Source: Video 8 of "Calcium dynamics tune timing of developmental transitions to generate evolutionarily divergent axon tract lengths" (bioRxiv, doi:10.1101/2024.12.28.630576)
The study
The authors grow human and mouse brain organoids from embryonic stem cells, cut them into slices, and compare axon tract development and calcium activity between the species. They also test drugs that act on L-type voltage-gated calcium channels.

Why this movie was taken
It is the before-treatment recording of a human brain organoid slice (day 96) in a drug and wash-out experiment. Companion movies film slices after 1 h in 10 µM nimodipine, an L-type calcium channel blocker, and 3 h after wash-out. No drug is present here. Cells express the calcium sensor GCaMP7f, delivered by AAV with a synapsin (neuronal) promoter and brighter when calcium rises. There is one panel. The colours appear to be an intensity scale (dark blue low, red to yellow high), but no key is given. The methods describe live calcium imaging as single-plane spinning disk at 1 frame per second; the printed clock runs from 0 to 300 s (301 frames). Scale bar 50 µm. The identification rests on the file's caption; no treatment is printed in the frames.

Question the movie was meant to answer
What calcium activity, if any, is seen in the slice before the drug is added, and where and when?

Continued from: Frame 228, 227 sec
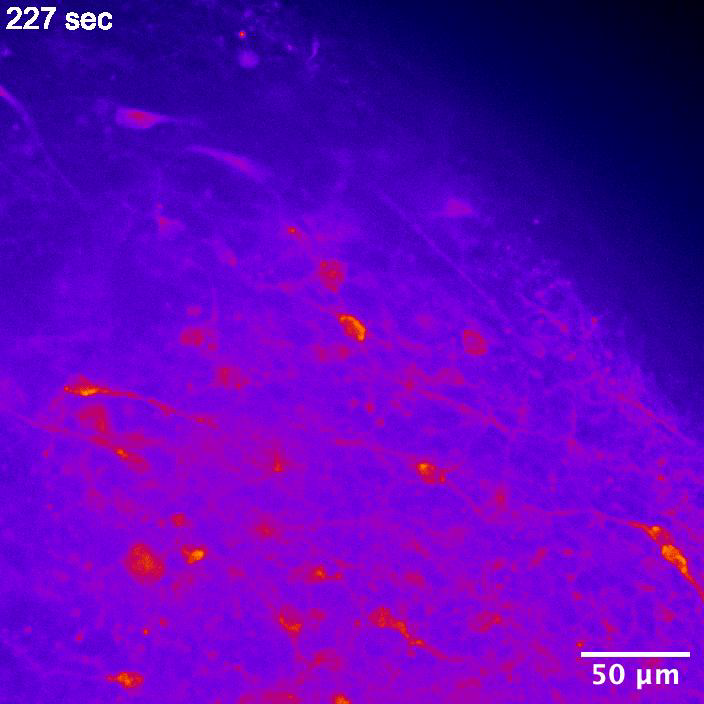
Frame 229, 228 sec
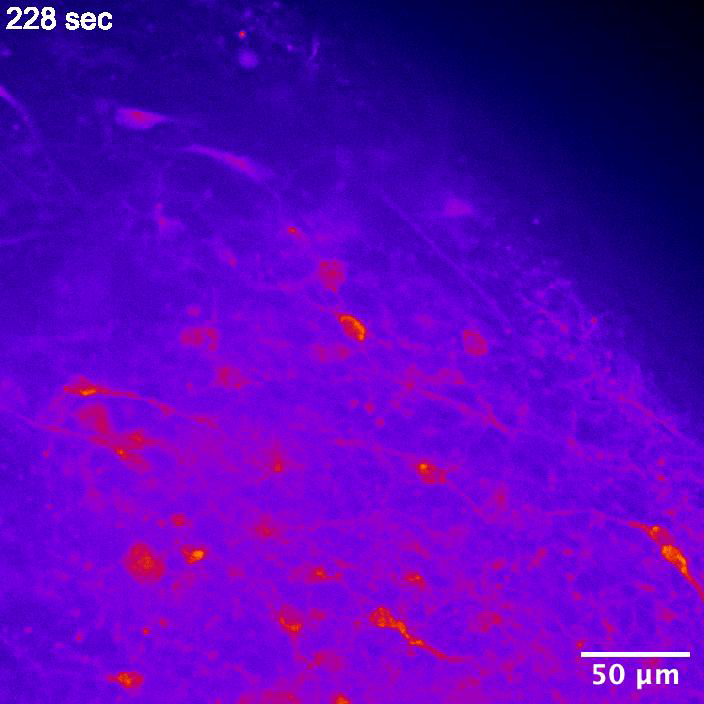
The tapering neuron fires again before it has cleared its last burst. After about 7 s of decline, calcium turns upward in both its soma and process, about 9 s after its last onset, as in several earlier cycles. Residual depolarization or fresh synaptic input could re-trigger it before calcium reaches baseline.

The soma about 20 µm away reloads in the same second, while the one about 40 µm away simply stays raised in its own train. The mid-slice soma about 70 µm away had fired one second earlier, at 227 s, and is still high, adding another near-coincidence with the tapering neuron. The close timing of these three cells supports local coupling or shared input, but 1 s sampling cannot show which fired first.

Separately, a soma near the curved-process neuron and a thin neurite toward the slice edge brighten. Most other cells, including the small cell beside the large bright soma, change little.

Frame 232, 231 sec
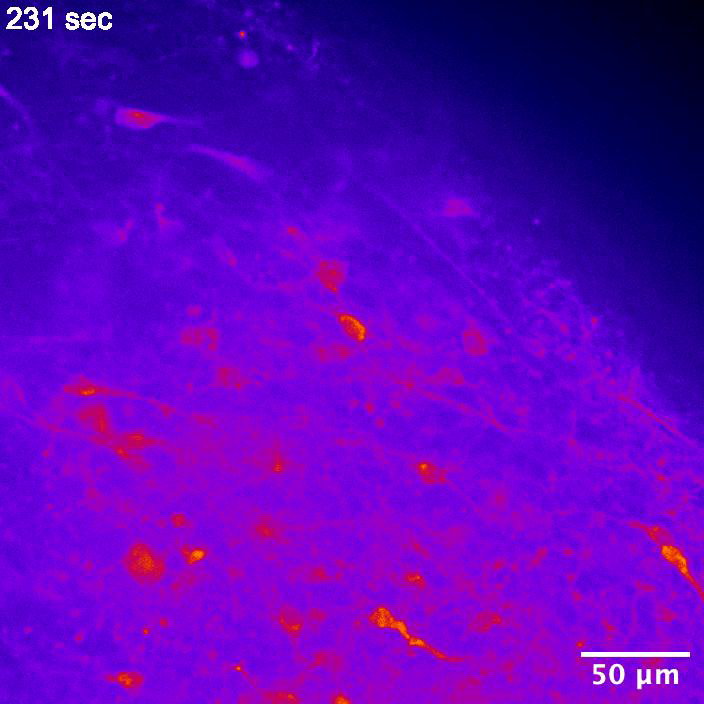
The tapering neuron sustains its new burst rather than clearing it: calcium climbs further by 229 s and stays high in soma and process to 231 s, which fits repeated spikes or a prolonged depolarization. The soma about 20 µm away loses little, but the mid-slice soma that fired just before them fades along with its fine process, and the soma about 40 µm away sinks slightly. Whatever started these cells, they do not hold a shared plateau, so any common drive was brief or was followed by each cell's own firing.

Elsewhere the neuron that lit up at 225 s beside the larger soma clears much of its calcium from body and long neurite by 231 s while the larger soma remains steady, showing that the touching pair is not locked together. The curved-process neuron keeps declining. New activity is local: a tiny varicosity or small soma with a thin process lights up deep in the slice from 229 s, and a neurite at the margin and one of the spindle–elongated pair brighten.

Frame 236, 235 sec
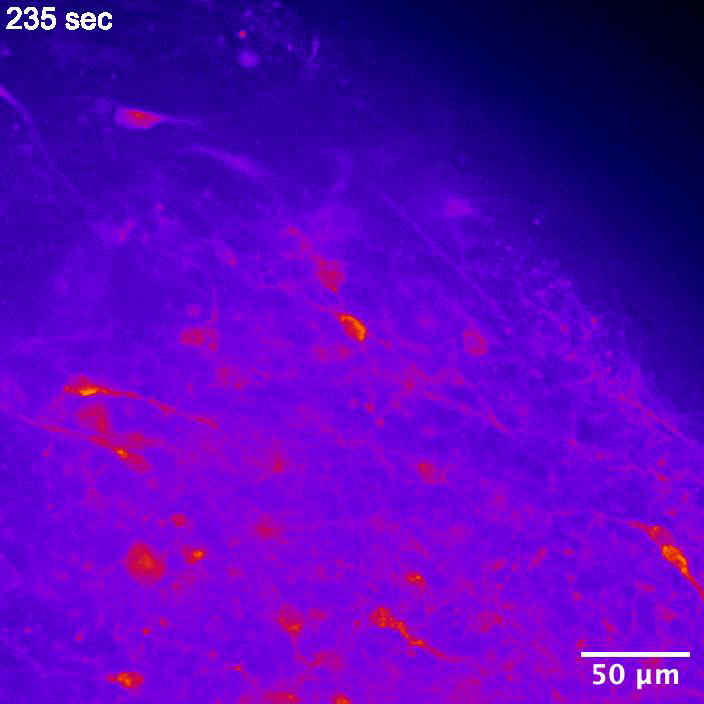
A previously dim neuron lying between the tapering neuron and the mid-slice soma fires one brief event, the clearest short transient so far. Calcium appears within a second at 232 s in its small soma and in a bent neurite rising toward the mid-slice soma. The neurite loses its signal by 233 s, and the soma is almost at background by 235 s. That course fits one or a few spikes followed by prompt clearance, unlike the usual transients here, which take 5–8 s to halve. The mid-slice soma keeps fading, so even if the neurite contacts it, this firing did not visibly recruit it.

Deep in the slice, the neuron that first fired at 225 s beside the larger soma refires at 232 s along its long neurite and stays high to 235 s.

The tapering neuron starts to clear calcium. Its neighbour about 20 µm away recovers by 233 s and the one about 40 µm away by 235 s, so neither needs a fresh burst from it, which weakens simple local driving.

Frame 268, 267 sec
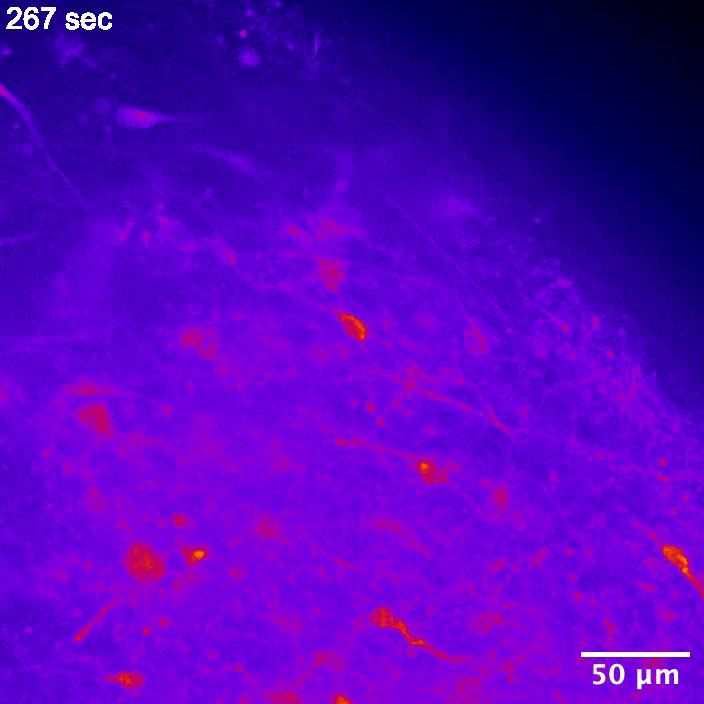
The tapering neuron and the mid-slice soma about 70 µm away fire almost together twice, while the tapering cell's nearer neighbours stay out. The tapering neuron clears to a low by 250 s, jumps in soma and process at 251 s, fades to 261 s and fires again at 262–263 s. The mid-slice soma jumps at 252 s and again at 263 s. The soma about 20 µm from the tapering neuron has faded by 246 s and stays quiet; the one about 40 µm away peaks near 240 s, then falls silent. Any link is therefore selective and not simply a matter of distance.

The 251–253 s rise is broader: the curved-process neuron refires at 253 s after its long decline, and the spindle neuron reloads at 252 s. About half of the tracked cells start within three seconds, but crowded independent firing could sometimes give that many.

A long process near the mid-slice soma lights at 255 s, out of step with it, so it probably belongs to another cell. The small cell beside the large bright soma stays high past 251 s, clears by 264 s and refires at 265 s. Two neurons flanking the larger soma lose calcium.

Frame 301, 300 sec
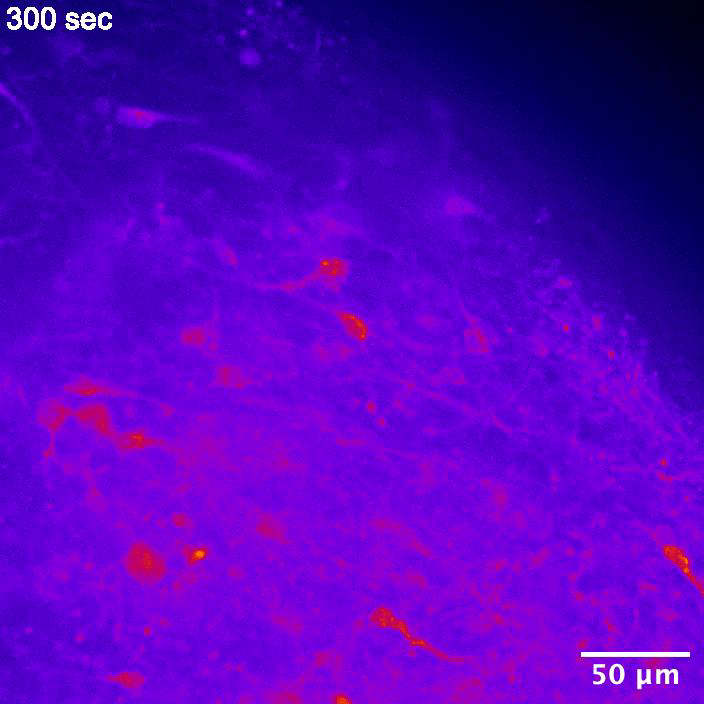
Neurons keep firing to the end, so the drug-free baseline is sustained, largely asynchronous activity with no slice-wide event. The tapering neuron fires at 271, 284 and 294 s. The mid-slice soma about 70 µm away follows the first by one second, at 272 s, then fades and ignores the other two. Over the recording, 8 of its 12 bursts began within a second of a tapering-neuron burst, against about 3 expected by chance, so some shared input is likely, though not reliable.

The small soma about 20 µm from the tapering neuron fires at 276 and 293 s, the second a second before the tapering cell. The small cell beside the large bright soma fires at 275, 284 and 296 s, once together with the tapering neuron and twice apart, so there is no fixed opposite phase.

A long process near the mid-slice soma lights at 288 s while that soma is dim, as expected if it belongs to another cell. The curved-process neuron refires at 268, 281 and 289 s. Around the larger soma, three neighbours light in turn: one at 272 and 299 s, one at 280 and 286 s along its neurite, one at 288 s. Relay or independent bursting could explain this.

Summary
Neurons in this human organoid slice fire spontaneously. Each episode raises calcium, reported by GCaMP7f, within about a second, and clearance then typically takes 5–8 s to halve it. Some neurons were already clearing calcium at the start, but the accompanying slight dimming of the whole tissue also opens the nimodipine recording, so it is probably an illumination effect. Scattered neurons fired from 5–8 s, often lighting soma and process together. Activity then built up: of 24 neurons and small active sites followed, 8 fired in the first 30 s, 18 by 90–120 s and 19–23 per 30 s from 150 s. Many apparent plateaus, including the curved-process neuron's, are bursts stacked before the last has cleared. The tapering neuron burst about 22 times, 7–29 s apart. A mid-slice soma about 70 µm away began 8 of its 12 bursts within a second of one of these; other pairings were mostly near chance. The spindle neuron fired throughout. The large bright soma dimmed slowly without transients, from bleaching or focus drift. Marginal granules faded while new neurites emerged, so the focal plane probably moved through the slice.

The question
The movie answers this clearly for the kind and timing of activity, and partly for its extent. Before drug, the slice shows sustained, mostly asynchronous calcium transients in scattered neurons and neurites, from near the edge to deep in the slice, beginning within 5–8 s, rising over the first two to three minutes and lasting to 300 s. No slice-wide event occurred in any frame. The largest clusters, at 182–183 and 252 s, involved about half of the 24 sites, at the upper limit of what independent firing would give. The frames at 105, 174, 182–184 and 251–253 s show near-coincident onsets; 109, 166 and 228 s show differing sets of active cells. One drifting plane misses cells above and below. L-type dependence cannot be read from this movie. In the companion recordings the same event search found none in nimodipine and many after wash-out, which fits reversible block, but the fields differ and one slice is not a statistic.

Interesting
1. The tapering neuron and the mid-slice soma about 70 µm away may share input. Eight of 12 bursts coincided within a second, against about 3 expected, but the order varied, one fired without the other, and this was one of many possible pairs. Confidence is moderate. Faster imaging, paired patch recording and blocking synaptic receptors would test it.

2. Activity roughly doubled or tripled after the first minute. Recruitment through the network, a response to the imaging light, or focus drift bringing cells into view could explain it. Abrupt, full-sized first events in several cells argue against drift alone. A longer dark-adapted recording with volumetric imaging and several light levels would separate these.

3. Transients decay slowly, over several seconds in most cells, yet one neuron's event at 232 s was nearly gone by 235 s. Prolonged depolarization, weak calcium extrusion or strong sensor buffering could slow the rest; maturity might differ between the cells. I am confident of the difference, not its cause. Patch recording during imaging, then staining for subtype markers, would help.

